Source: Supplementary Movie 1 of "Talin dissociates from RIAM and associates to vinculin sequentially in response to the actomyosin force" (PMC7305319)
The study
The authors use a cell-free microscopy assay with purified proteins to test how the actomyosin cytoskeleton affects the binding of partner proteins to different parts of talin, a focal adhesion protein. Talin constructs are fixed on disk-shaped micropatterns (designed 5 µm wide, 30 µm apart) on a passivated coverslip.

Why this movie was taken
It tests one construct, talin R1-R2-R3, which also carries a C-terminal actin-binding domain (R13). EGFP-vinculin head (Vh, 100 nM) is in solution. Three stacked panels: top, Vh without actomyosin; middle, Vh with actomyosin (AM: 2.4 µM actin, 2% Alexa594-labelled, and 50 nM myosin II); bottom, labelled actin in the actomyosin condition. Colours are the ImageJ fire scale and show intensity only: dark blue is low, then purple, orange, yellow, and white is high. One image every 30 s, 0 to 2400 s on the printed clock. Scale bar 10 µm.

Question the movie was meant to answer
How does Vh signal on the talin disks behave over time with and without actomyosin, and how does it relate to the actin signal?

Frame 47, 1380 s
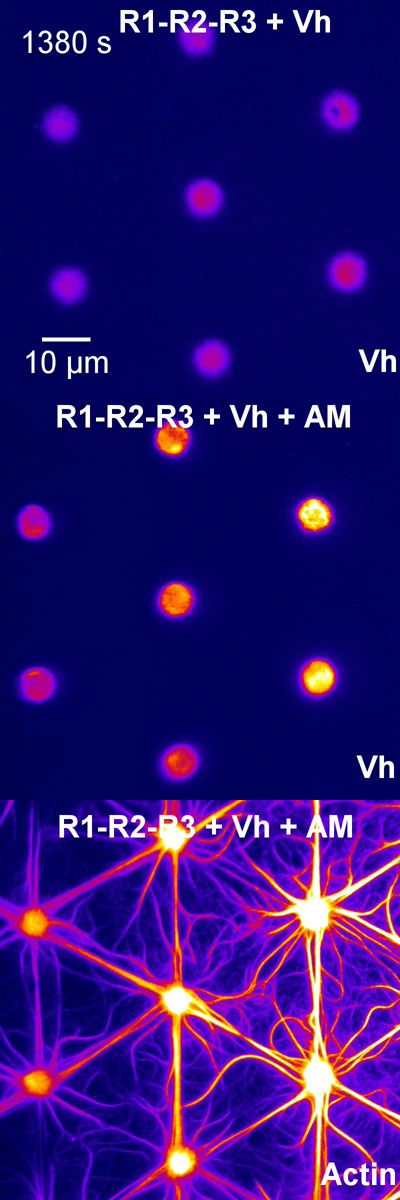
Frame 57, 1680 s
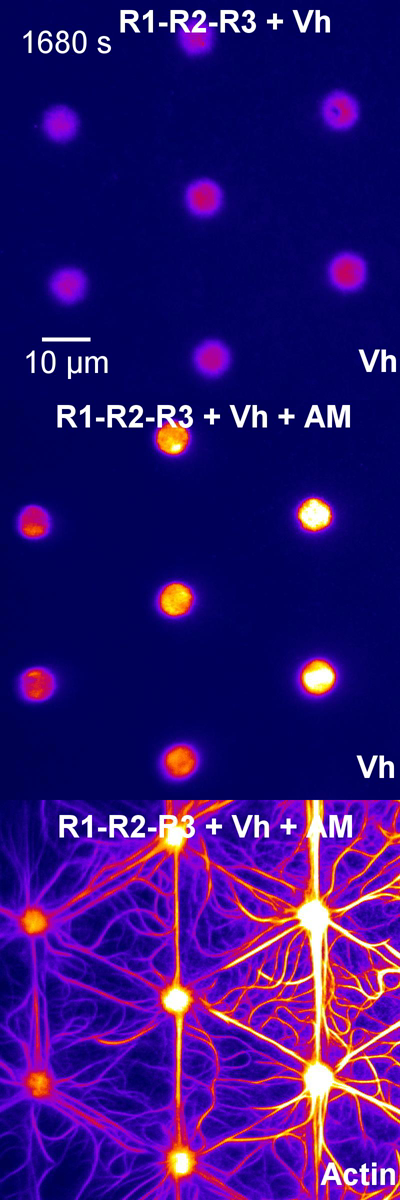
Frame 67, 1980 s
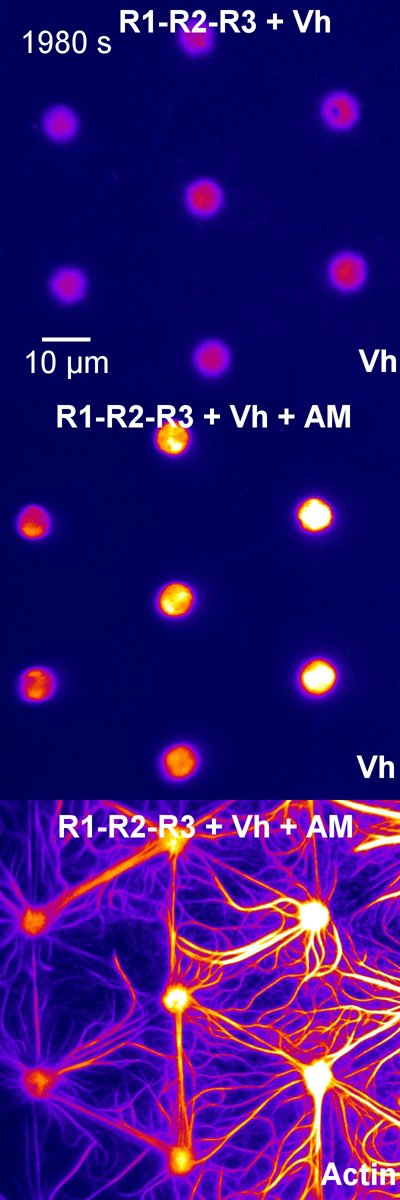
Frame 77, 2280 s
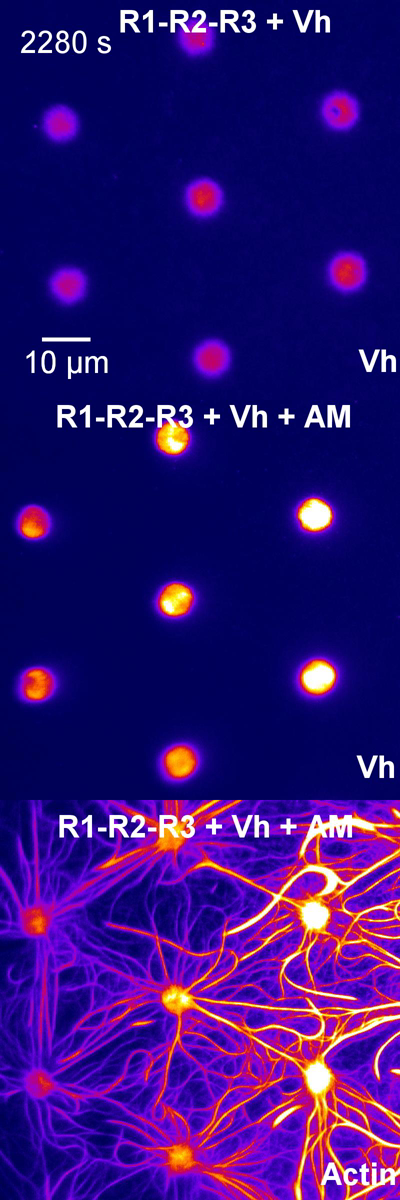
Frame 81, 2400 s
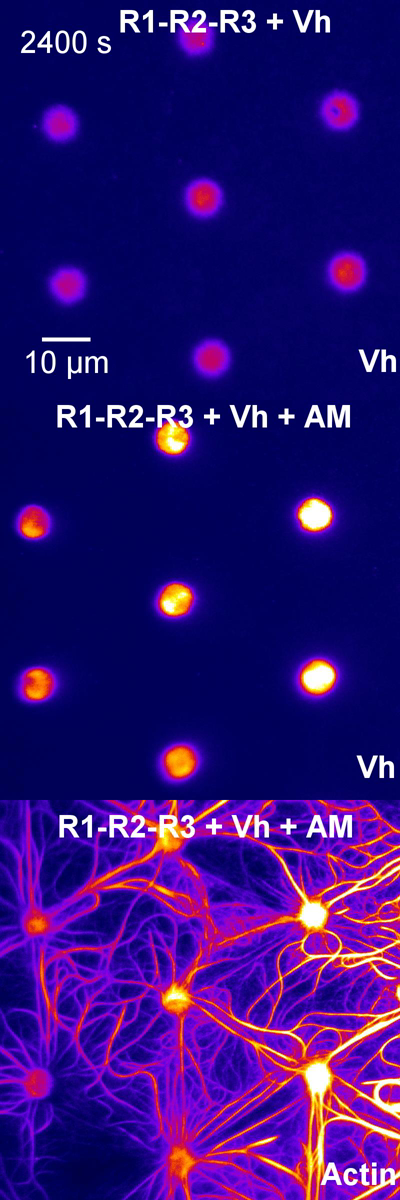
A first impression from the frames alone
Vh on talin stays or still rises while the actin core on the same disk dims. Seen: actin cores on the left, bottom and central disks dim from about 1560-1830 s onward, while Vh on these disks holds or keeps rising to 2400 s. Known: other work reports that bound vinculin hinders talin refolding. Inference: Vh may lock talin open, so the disk keeps a memory of past pulling (hysteresis). Remaining short filaments could still pull, and bleaching could exaggerate the actin loss.

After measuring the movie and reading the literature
Vinculin stays on talin as actin cores fade
On 4 of 4 measurable talin spots the actin core fades late in the movie while bound vinculin head keeps rising; the effect is real and repeats, but the authors already plot it, and whether vinculin locks talin open was never tested.

The decisive tests, removing actin or stopping myosin after vinculin has loaded, washing out free vinculin head (Vh) and photobleaching bound Vh, are in none of the movies. What follows concerns what is seen, not its cause.

The observation holds in 4 of 4 measurable disks; two saturated right-hand disks are left out. Between 1440-1680 s and 2160-2400 s core actin falls 18-41%, the smallest value on a clipped disk, while Vh rises 28-39 display levels. The rise is 2-4 times that on matched positions without actomyosin, and Vh rises across every sampled block of each disk. Actin away from the disks stays flat and the Vh disks hardly move, so uniform bleaching or defocus is unlikely. Against this, bright filaments on the left lose about 10%, and selective bleaching or lifting of core actin cannot be excluded.

The pattern repeats with the same fixed windows in 19 of 19 disks from Movies 2, 7 and 8, though the loss is only 2-16% in Movie 2, and in Movie 8 actin fell everywhere. R7-R8 gave 0 of 3.

The lock or memory reading is untested. Dimmed cores keep much actin and still anchor filaments, so pulling may continue. Actin brightness is not force: the authors' unpublished blebbistatin image shows actin cores with almost no Vh on full-length talin, and short capped filaments with myosin suffice to recruit Vh. A lock alone would hold Vh level; the continuing rise needs sites still opening or slow filling. I tried to separate the two with Movie 4, where no Vh is present. RIAM did not return in 7 of 7 disks, but actin fell in only 5 of 7, control RIAM also declines, and RIAM change did not follow actin change, so it does not decide. Best reading: residual force plus slow Vh loading and unloading, about 0.6; a lock may contribute.

The source already shows the effect. Supplementary Fig. 5b averages 54 disks in which actin falls from about 100 to 65 while Vh rises to 2400 s. The authors call actomyosin organisation transient, cite slow Vh dissociation after force release, and told reviewers that attempts to reverse binding with blebbistatin washed the network away. The nearest other paper opened, PMC10354202, reports the lock in single molecules. What is left is a per-disk description of a plotted result.

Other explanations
1. Vinculin lock or hysteresis: about 0.2 as the main cause, and it may contribute. For: opened tweezers work reports vinculin locking talin R3 unfolded, with full-length vinculin bound for about 1 h at 8.5 pN. Against: force is not shown to be gone, and Vh rises in 4 of 4 disks rather than merely staying. The Vh-actin loop arises with any slow binder after a faster transient, so it does not test memory.
2. Bleaching, focus or display: about 0.08 as the main cause here. Against: flat far actin, stable Vh disks, and the same trend with another dye. For: 10% loss in bright left filaments, and far actin falls in Movie 8. Selective bleaching of slowly exchanging core actin is not excluded; no bleaching correction is described.
3. Core actin moving up out of the optical section or spreading: about 0.12. Edge signal at 12-20 px also falls on 4 of 4 disks (L1 88 to 61, L2 85 to 54, central 159 to 105, bottom 125 to 91), against simple local spreading. Height was not recorded.
4. Constitutive Vh binding alone: rejected; it is about a quarter to two-fifths of the late rise.

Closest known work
Nearest: PMC7305319, the source (opened). Same construct, same opposite trends (Supplementary Fig. 5b, 54 disks) and slow Vh dissociation in the Discussion. What is left as new is only the per-disk description and fixed-window counts; no new biology.
PMC10354202 (opened): tweezers; vinculin locks R3 unfolded and precludes refolding. Same idea; differs in known force, single molecules, no actomyosin.
PMC4686655 (opened): constitutively active full-length vinculin stabilises adhesions under Y-27632. Cellular.
PMC12757075 (opened): states that slow vinculin dissociation locks alpha-catenin extended. Related protein.
PMC11532549 (opened): nothing found on persistence.
PMC11333002 (abstract only): simulations of vinculin on unfolded talin.
PMC3980218 (Yao 2014, 'locks talin in an unfolded conformation') and PMC3916842 (Ciobanasu 2014): not in the open collection; titles seen as citations in a check, not read.

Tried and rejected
Global bleaching, drift, duplicate frames: do not explain it in this movie. Constitutive binding: too small. Local link between actin loss and Vh change within disks: weak, mixed sign. Right-hand disks: saturated.
Peak-to-end comparison is biased because it picks the peak; replaced by fixed windows, where the Vh movies hold at 19 of 19 but Movie 4 actin falls in only 5 of 7 disks and R7-R8 actin in 1 of 3. An earlier statement that control RIAM is stable was too strong: it declines slowly.
R7-R8 as a force-release control: rejected, as actin rose in 2 of 3 disks; Vh changed by -2, -15 and +6 levels, so the measure can detect a fall in Vh.
The Vh-against-actin loop: not diagnostic of hysteresis.
Could not be run: myosin inhibition or actin removal after loading, Vh washout, photobleaching of bound Vh.

